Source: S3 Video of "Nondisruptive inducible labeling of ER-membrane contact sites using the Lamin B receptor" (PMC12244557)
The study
The authors work with human cells in which an ER protein carries an FKBP tag and an anchor protein on a partner membrane carries an FRB tag. Rapamycin makes FKBP and FRB bind each other, so the pairing can be started during filming.

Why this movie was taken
It follows the tagged ER protein and a second ER protein in the same living HCT116 cells. Left panel (green in merge): LBR-FKBP-GFP, Lamin B receptor, which resides in the ER and inner nuclear envelope. Middle panel (red in merge): mCherry-Sec61β, an ER protein used to view the ER; it has no FKBP tag. Right panel: merge, with the plasma membrane anchor SH4-FRB-EBFP2 in blue. Rapamycin (200 nM) is added between the first and second frame. There are 10 frames; the printed clock (mm:ss) runs from 00:00 to 13:00. Scale bar 10 µm.

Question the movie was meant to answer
After rapamycin, does the distribution of LBR-FKBP-GFP change, and does the ER seen with mCherry-Sec61β change in any way?

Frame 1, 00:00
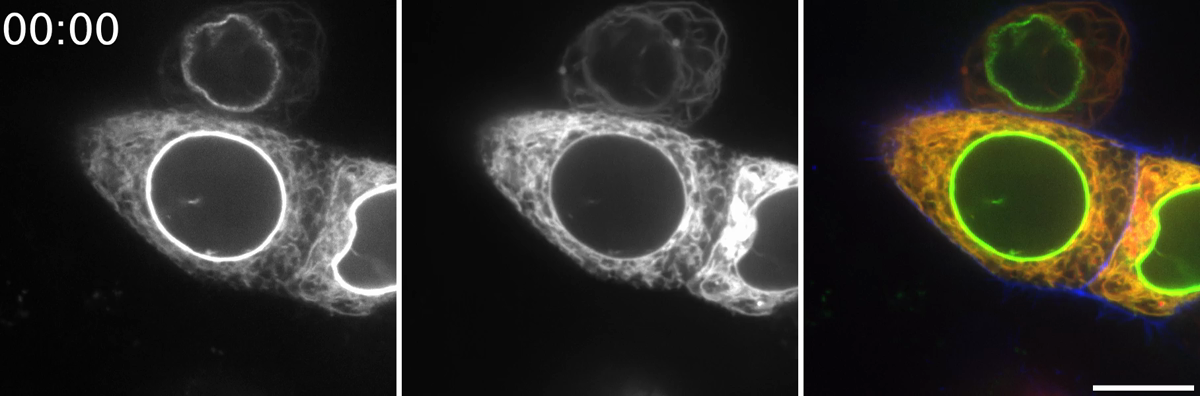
The ER is one continuous membrane system, running from peripheral tubules and sheets to the nuclear envelope, so its membrane proteins can diffuse throughout it. LBR is made in the ER, and other work shows that it diffuses past nuclear pores to the inner nuclear membrane, where lamin B and chromatin retain it. Sec61β has no such strong nuclear retention and reports the general ER. The SH4 anchor holds FRB on the cytosolic face of the plasma membrane. Rapamycin should capture LBR-FKBP-GFP wherever ER comes within reach of that anchor, testing whether LBR redistributes and whether the ER is remodelled with it.

Before the drug, LBR occupies two pools: a strong, continuous nuclear rim and a weaker network through the cytoplasm. Sec61β labels the same network but a much fainter rim, as expected if LBR is selectively retained at the envelope. A short LBR-positive streak inside the central nucleus is probably an envelope infolding. The anchor outlines the cell edge, its fine protrusions and the border with the neighbour, where LBR shows no clear enrichment, so the pair is not visibly engaged. The neighbour also holds dense Sec61β-rich ER patches. The dim upper cell, with a wrinkled nucleus, shows little anchor and may respond poorly.

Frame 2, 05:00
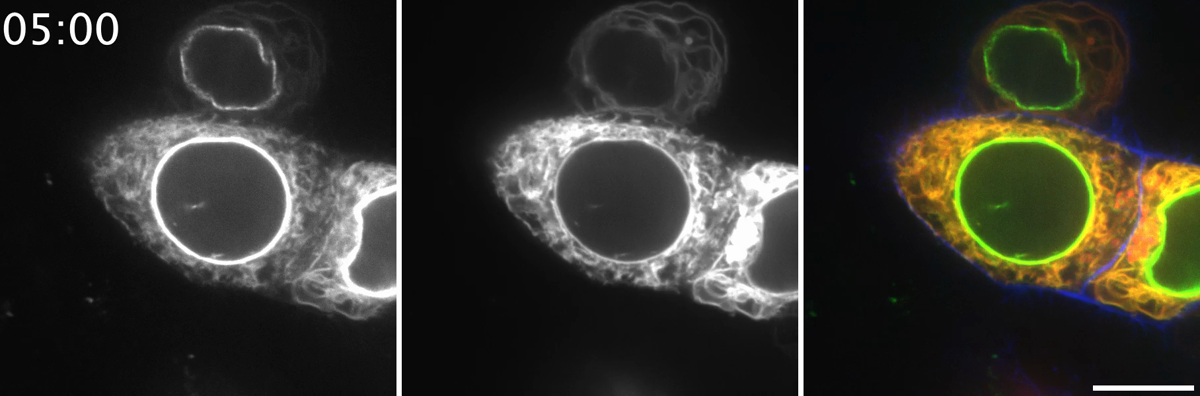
Rapamycin is now in the medium, but LBR has not yet visibly shifted to the plasma membrane. The central cell keeps a strong LBR rim and a cytoplasmic network, and its SH4-marked edge carries no continuous LBR line. A few pale spots where ER meets this edge are too weak to count as capture, since similar ones were present before the drug. The exact exposure is unknown, so the drug may only just have arrived. Pairing also requires LBR to reach the few places where ER lies close enough to the anchor.

The ER itself has become coarser and more open, with larger gaps near the tapered end and beneath the upper edge. LBR and Sec61β still share the strands, so the whole network has rearranged rather than LBR leaving it. Five minutes is ample for ordinary ER remodelling, so this is probably normal motion or a response to drug addition, perhaps with a slight focus shift. The intranuclear LBR streak persists, consistent with a stable infolding.

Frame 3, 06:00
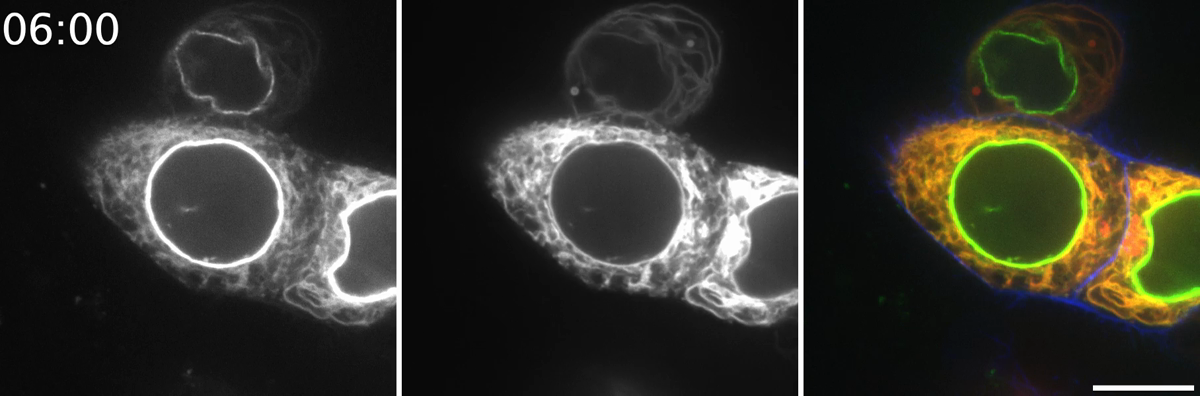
The LBR-FKBP pool is still distributed through the ER and nuclear envelope, so one more minute has not produced clear capture at the plasma membrane. The central cell keeps its bright LBR rim, and most of its cortex and the border with the neighbour carry anchor without a continuous LBR line. A few paler points lie along the upper border and cell edge. They could be the first rapamycin-bridged contacts, but they are too sparse to separate from ER tubules that simply pass close by.

The ER keeps rearranging: beneath the central nucleus, strands carrying both LBR and Sec61β now span wider gaps toward the cell edge. Because the two proteins move together, this looks like ordinary ER remodelling rather than selective movement of LBR. The neighbour's dense Sec61β-rich, LBR-poor patch has become more compact beside its indented nucleus, while its looped ER persists. The patch was already there before the drug, so its change is probably unrelated to tethering.

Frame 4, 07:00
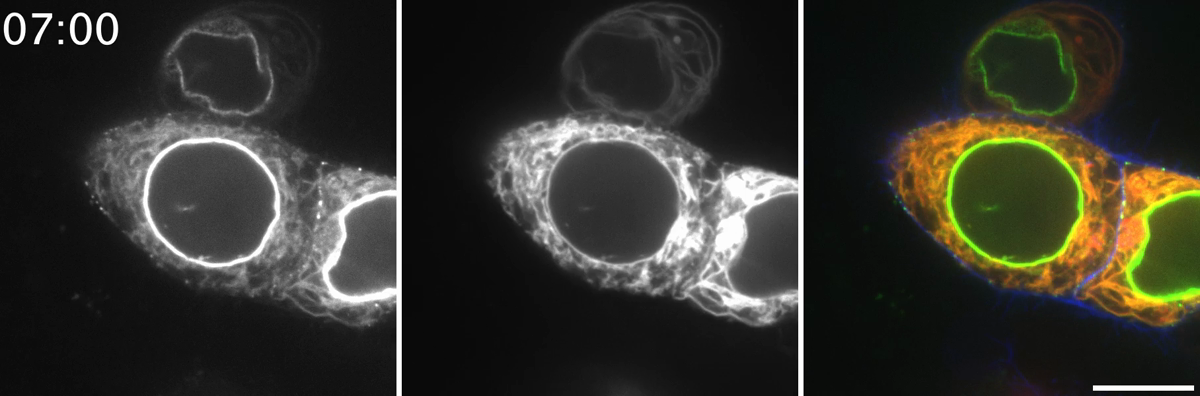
Rapamycin-driven capture has now begun: LBR-FKBP gathers in small, bright spots on the SH4-marked plasma membrane. They form a broken row along the border between the central cell and its neighbour, with a few more at the central cell's tapered tip and the neighbour's outer edge. At 06:00 these sites had no comparable spots. LBR diffusing through the ER is probably bridged to the anchor wherever ER already lies within reach, which would explain separate spots rather than a continuous line. Both cells could contribute to the border row.

Sec61β shows no matching bright spots, although fine ER tubules now reach toward the border from the neighbour. So LBR is being concentrated within ER at these contacts, without its untagged companion. The nuclear rim stays strong, so the captured LBR probably comes from the mobile ER pool. The upper cell, with little anchor, shows no such spots.

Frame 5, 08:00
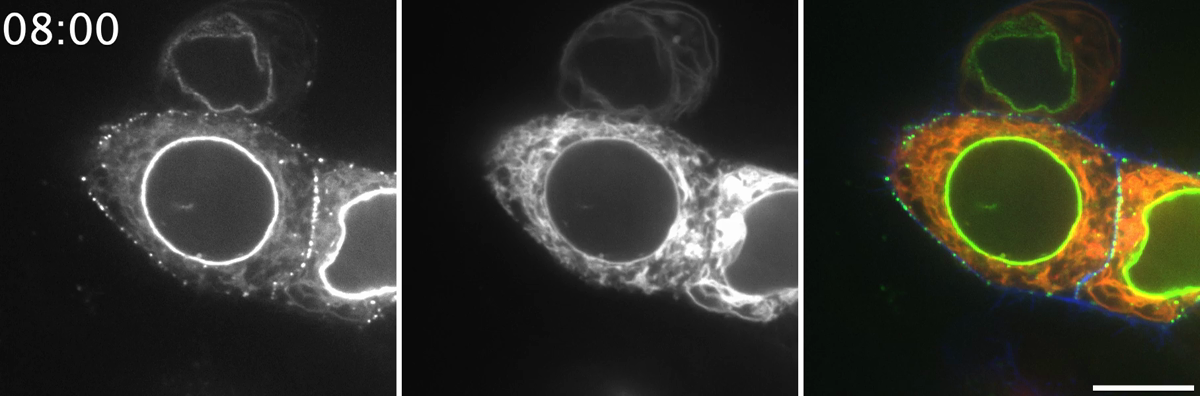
Capture of LBR-FKBP at the plasma membrane has accelerated and now involves almost the whole edge of the central cell. Within a minute, the sparse row at the border with the neighbour has become a dense, brighter chain, and new LBR spots line both free flanks along the SH4 anchor, so the resolvable contacts have risen from about 25 to 65. They remain separate rather than merging into a sheet. LBR is probably diffusing through the ER and being trapped wherever ER already touches the membrane, with each bridge holding the two close enough for more to form.

Capture is not confined to the cell surface. Inside the central cell, near the border, an SH4-bearing streak that carried no LBR spot at 07:00 now has one on it, so the anchor probably also traps LBR where ER meets an internal membrane.

The LBR network in the cytoplasm has faded while Sec61β remains bright in the same ER, which suggests that the mobile LBR pool is draining into the contacts; some bleaching adds to this. Sec61β forms no matching row of spots, so the ER is not gathering there wholesale. The nuclear rim stays strong, consistent with LBR held by lamin and chromatin. The anchor-poor upper cell now has a spot, with a fainter one beside it, at its outer edge, possibly a first, weak response.

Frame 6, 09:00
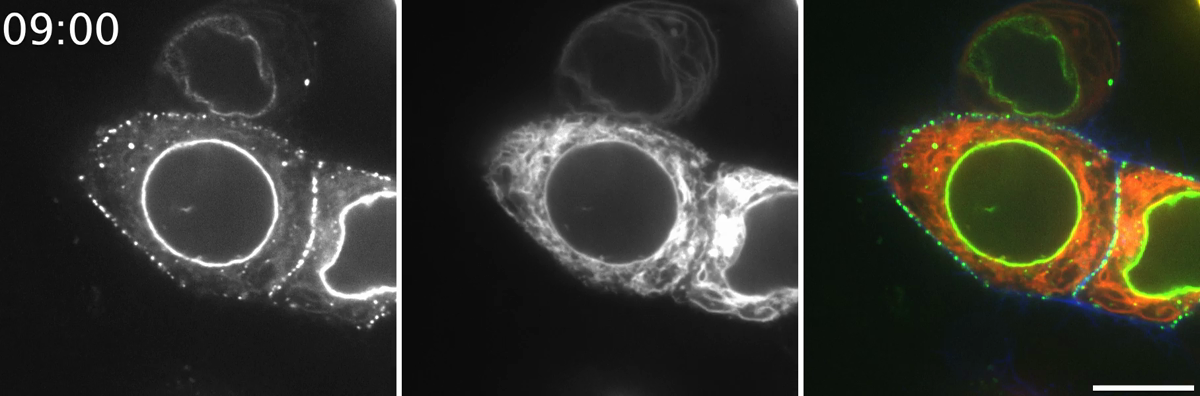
The contacts are both growing and multiplying: LBR-FKBP keeps arriving from the ER, and resolvable spots on the SH4 membrane rise by about a third, from roughly 65 to 86. Along the border between the two cells the spots have become larger and brighter, some nearly touching, and the chain now extends more completely along the border's lower end. Gaps persist, so capture still depends on where ER lies within reach. The neighbour's outer edge also gains spots.

The supply is visibly running down. The neighbour's looped ER has lost much of its LBR but keeps its Sec61β, and in the central cell the LBR pattern no longer closely follows the Sec61β network. Bleaching would dim the LBR strands without erasing their match to Sec61β, as happens in the paper's anchor-free control, so redistribution must contribute. The two bright rims cannot settle this because much of their signal is still saturated; the unsaturated rim of the upper cell is dimming, so bleaching is present too.

The LBR spot on the anchor-bearing structure inside the central cell persists, which supports capture on internal SH4 membranes; other spots inside the outline could be the same or membrane curving through the focal plane. The upper cell's two edge spots have brightened, supporting a weak response there.

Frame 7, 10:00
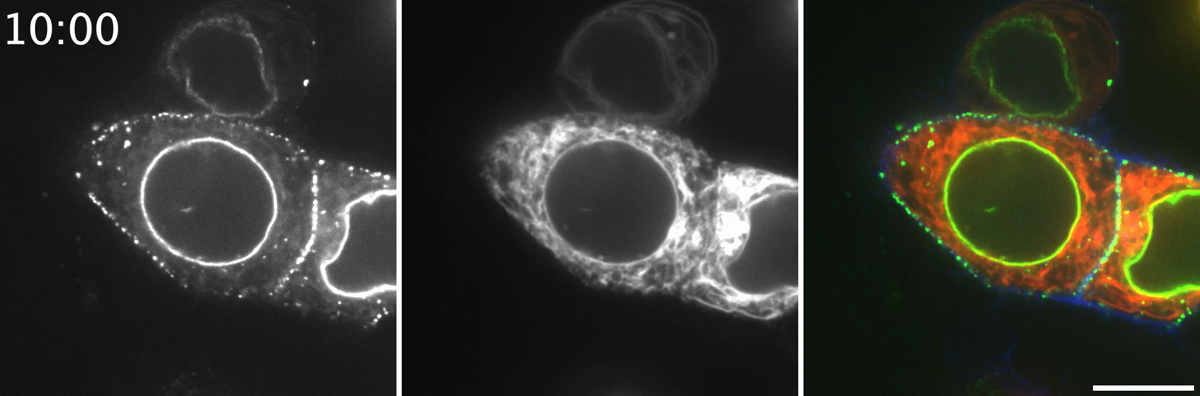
Capture has reached a plateau in number, while LBR-FKBP contacts along the border pack more closely. On the upper part of this border the bright segments now cover about nine-tenths of the membrane, with only narrow gaps between them, making an almost continuous line; lower down and along the free edges they remain separate. Since the number of contacts has barely changed, neighbouring ones have probably widened toward each other rather than new ones being seeded.

Sec61β shows no comparable change. The neighbour's ER presents a straight edge beside this border, but it did so before the drug and a minute ago, so that edge is no sign of ER being zipped onto the anchor. Sec61β is no brighter along the LBR line than just beside it. The tether therefore concentrates LBR within ER already lying at the membrane, and any finer flattening is below what these frames resolve.

The cytoplasmic LBR network has faded a little further, and little of its former pattern remains. The nuclear rims look slightly thinner, most simply through bleaching, although focus or slow loss of LBR could add to it. In the anchor-poor upper cell a third edge spot has joined the two already there, so its response is sparse but not limited to one site.

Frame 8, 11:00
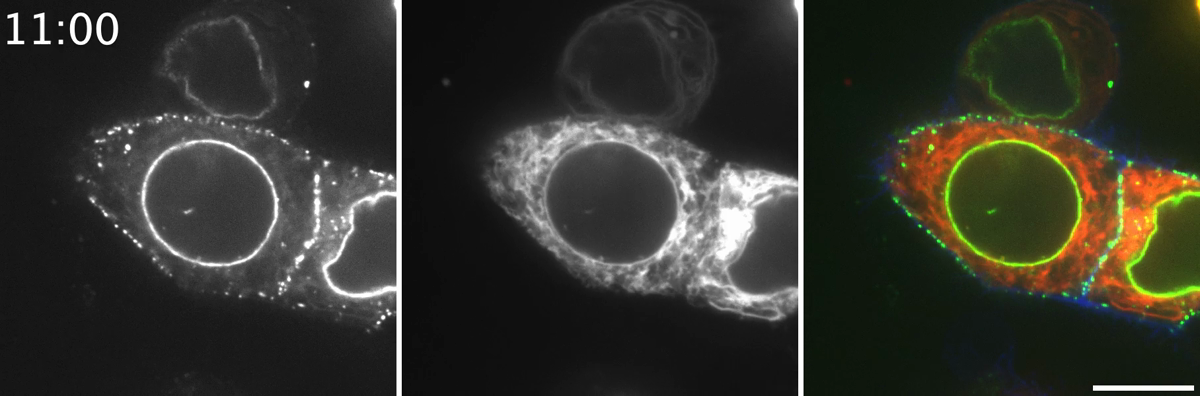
Capture has nearly levelled off: the LBR-FKBP contacts keep their places along the SH4-marked membrane, with few clear additions. The two cells' free edges remain lined by separate spots, and the cytoplasmic LBR network is about as faint as before, probably because little mobile LBR is left to recruit. The nuclear rims still hold a large pool, so LBR retained there is not released quickly, if at all.

The border line is again divided into short segments, with narrow gaps above and a wider one lower down, so the contacts had not fused into a stable sheet; they may shift along the membrane, or the line may have moved slightly out of focus.

Inside the neighbour, several bright LBR spots now cluster in the dense Sec61β-rich patch beside its indented nucleus. Faint SH4-bearing puncta lie in the same region, so these are probably also capture sites, on internal anchor-carrying membrane, although not every spot has a visible partner.

The neighbour's ER keeps its straight edge at the border, and the dense patch abuts it closely, but both features predate the drug. The central cell's ER stays a ragged network without matching Sec61β spots, so tethering has concentrated LBR without visibly gathering bulk ER.

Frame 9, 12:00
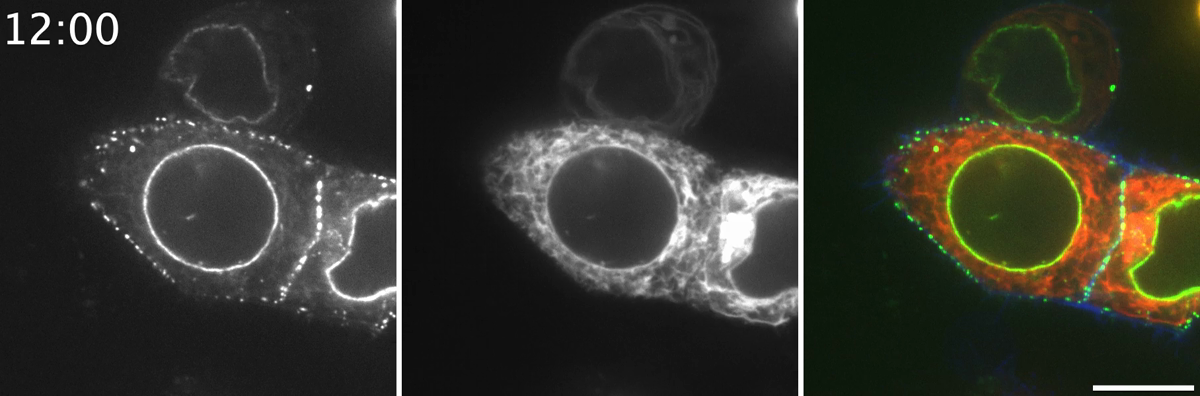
The captured LBR is now being held rather than added to: no new stretch of membrane is recruited, and the contacts are slightly fewer and dimmer, as bleaching alone could make them. Along the border between the two cells, LBR-FKBP sits in short segments that follow the whole boundary, including its lower bend, while the upper part shows more gaps than a minute ago. This shuffling fits contacts that shift a little along the membrane, or in focus, without sealing into one sheet. The free edges keep their separate spots, and the cytoplasmic LBR stays very faint, so few mobile molecules probably remain.

The LBR spots in the neighbour's dense ER patch have changed from a few bright points to a scatter of smaller ones, so these internal sites move or split faster than those at the cell surface.

Sec61β keeps its straight edge beside the upper border, as before the drug, but along the lower border its edge is softer than it was at the start even though LBR contacts are present there. Bridged LBR is therefore not visibly drawing more ER onto the membrane. Elsewhere the Sec61β network keeps reshuffling and stays spread through the cytoplasm. The nuclear rims persist, consistent with strong retention. The upper cell still shows one bright and two weaker edge spots.

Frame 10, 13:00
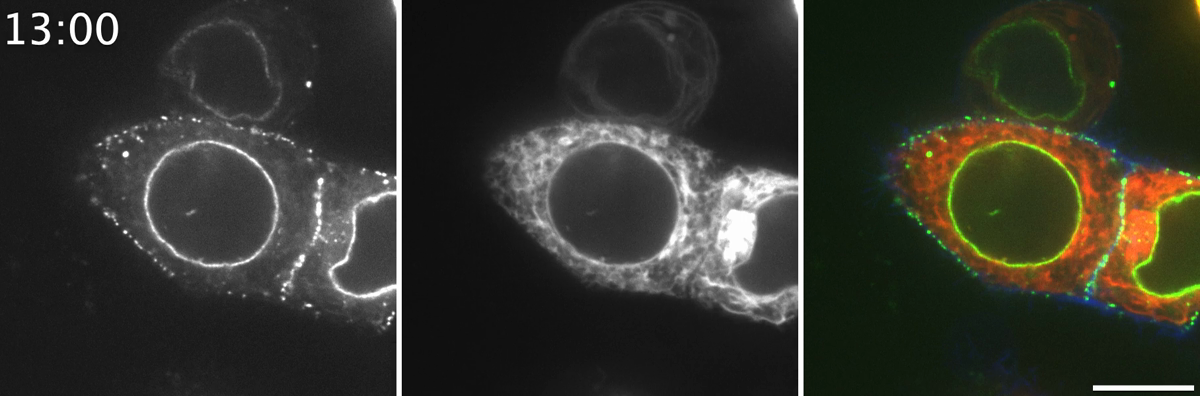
The LBR-FKBP distribution has largely settled: it remains in contacts along the SH4-marked membrane and in the nuclear rims, with the cytoplasmic network still depleted. Along the upper border between the two cells, the segments form a beaded line with narrower gaps than a minute ago, but lower down they remain separate. As this line has joined and broken before, small shifts in contacts or focus could explain it. Free-edge spots persist, some fainter, without a new wave of capture. A few LBR spots also remain in the neighbour's dense ER patch.

Sec61β still shows the neighbour's ER edge beside the upper border, while along the lower border that edge has become softer than before the drug, although LBR contacts remain there. ER position at the membrane thus varies independently of LBR capture, as expected of ordinary ER motion. The neighbour's dense ER patch has become slightly broader, but it was remodelling before capture.

Overall, rapamycin redistributes mobile LBR strongly, while bulk ER keeps its network and lamina-retained LBR probably stays put. The upper cell keeps one bright and two weaker edge spots, without a continuous row.

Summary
The ER is one membrane system continuous with the nuclear envelope. Rapamycin joins FKBP on mobile LBR to FRB on the plasma membrane, so LBR should be trapped wherever ER comes within reach. At 00:00, LBR fills the nuclear rims and shares the cytoplasmic ER with Sec61β. Through 06:00 the ER rearranges, but LBR shows no clear capture. At 07:00 about 25 LBR spots appear on the SH4-marked membrane, first mainly along the border between the central cell and its neighbour. They number about 65 at 08:00 and 86 at 09:00, when they line most of both cells' visible edges, and then level off. Meanwhile the cytoplasmic LBR network loses its match to Sec61β, so mobile LBR has probably drained into the contacts. From 10:00 to 13:00 border segments join and separate again. A few LBR spots also form inside the cells, one of them on an SH4-bearing structure seen before capture. The nuclear rims persist but become thinner and dimmer; other work shows that diffusion through the ER and retention on nuclear partners place proteins such as LBR there (PMC5587084). Sec61β stays throughout the ER network. The anchor-poor upper cell gains only three isolated edge spots.

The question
LBR-FKBP changes distribution clearly: it is spread through the ER at 06:00, first captured at 07:00, widespread by 08:00–09:00, and still in plasma membrane contacts at 13:00. Its nuclear pool largely remains.

Sec61β keeps its general network and forms no matching row of spots, so LBR concentrates without gathering bulk ER. Its strands do rearrange, but this began before visible capture. The neighbour's straight ER edge beside the border was there before the drug, and Sec61β does not brighten along the LBR line.

The movie answers the LBR part clearly; for the ER it shows no large-scale change, but small changes at contacts are unresolved. The paper's anchor-free control film (S2) shows no row of LBR spots at the cell edge after rapamycin; there its LBR simply fades, still matching Sec61β.

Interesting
1. Capture is first seen late but spreads quickly, in both neighbouring cells, between 06:00 and 09:00. In the paper's S1 film, of a mitotic cell with another anchor, spots appear within about a minute of rapamycin. Addition late in the five-minute gap, slow drug arrival or cooperative bridging could explain the delay here. The timing is clear; the cause is not. Faster imaging with a dye added alongside rapamycin, across several doses, could separate them.

2. LBR forms separate spots although the anchor is nearly continuous. Pre-existing ER–plasma membrane contacts may seed capture. The paper's S4 film supports this: MAPPER, a marker of ER–plasma membrane junctions, is already in cortical spots before rapamycin, and LBR then gathers in the same places. I am fairly confident, but that cell is mitotic, with another anchor, and MAPPER is itself a tether. Marking endogenous contact proteins in interphase cells, with electron microscopy afterwards, would test it here.

3. The rims dim after capture, but the rim of the weakly responding upper cell roughly halves from start to end, and rims in the anchor-free control lose even more. Bleaching can therefore account for the dimming, without LBR leaving the envelope. A slow, small loss is not excluded, because the bright rims are saturated for much of the movie. Photoactivating rim LBR, to see whether it reaches the contacts, would decide.

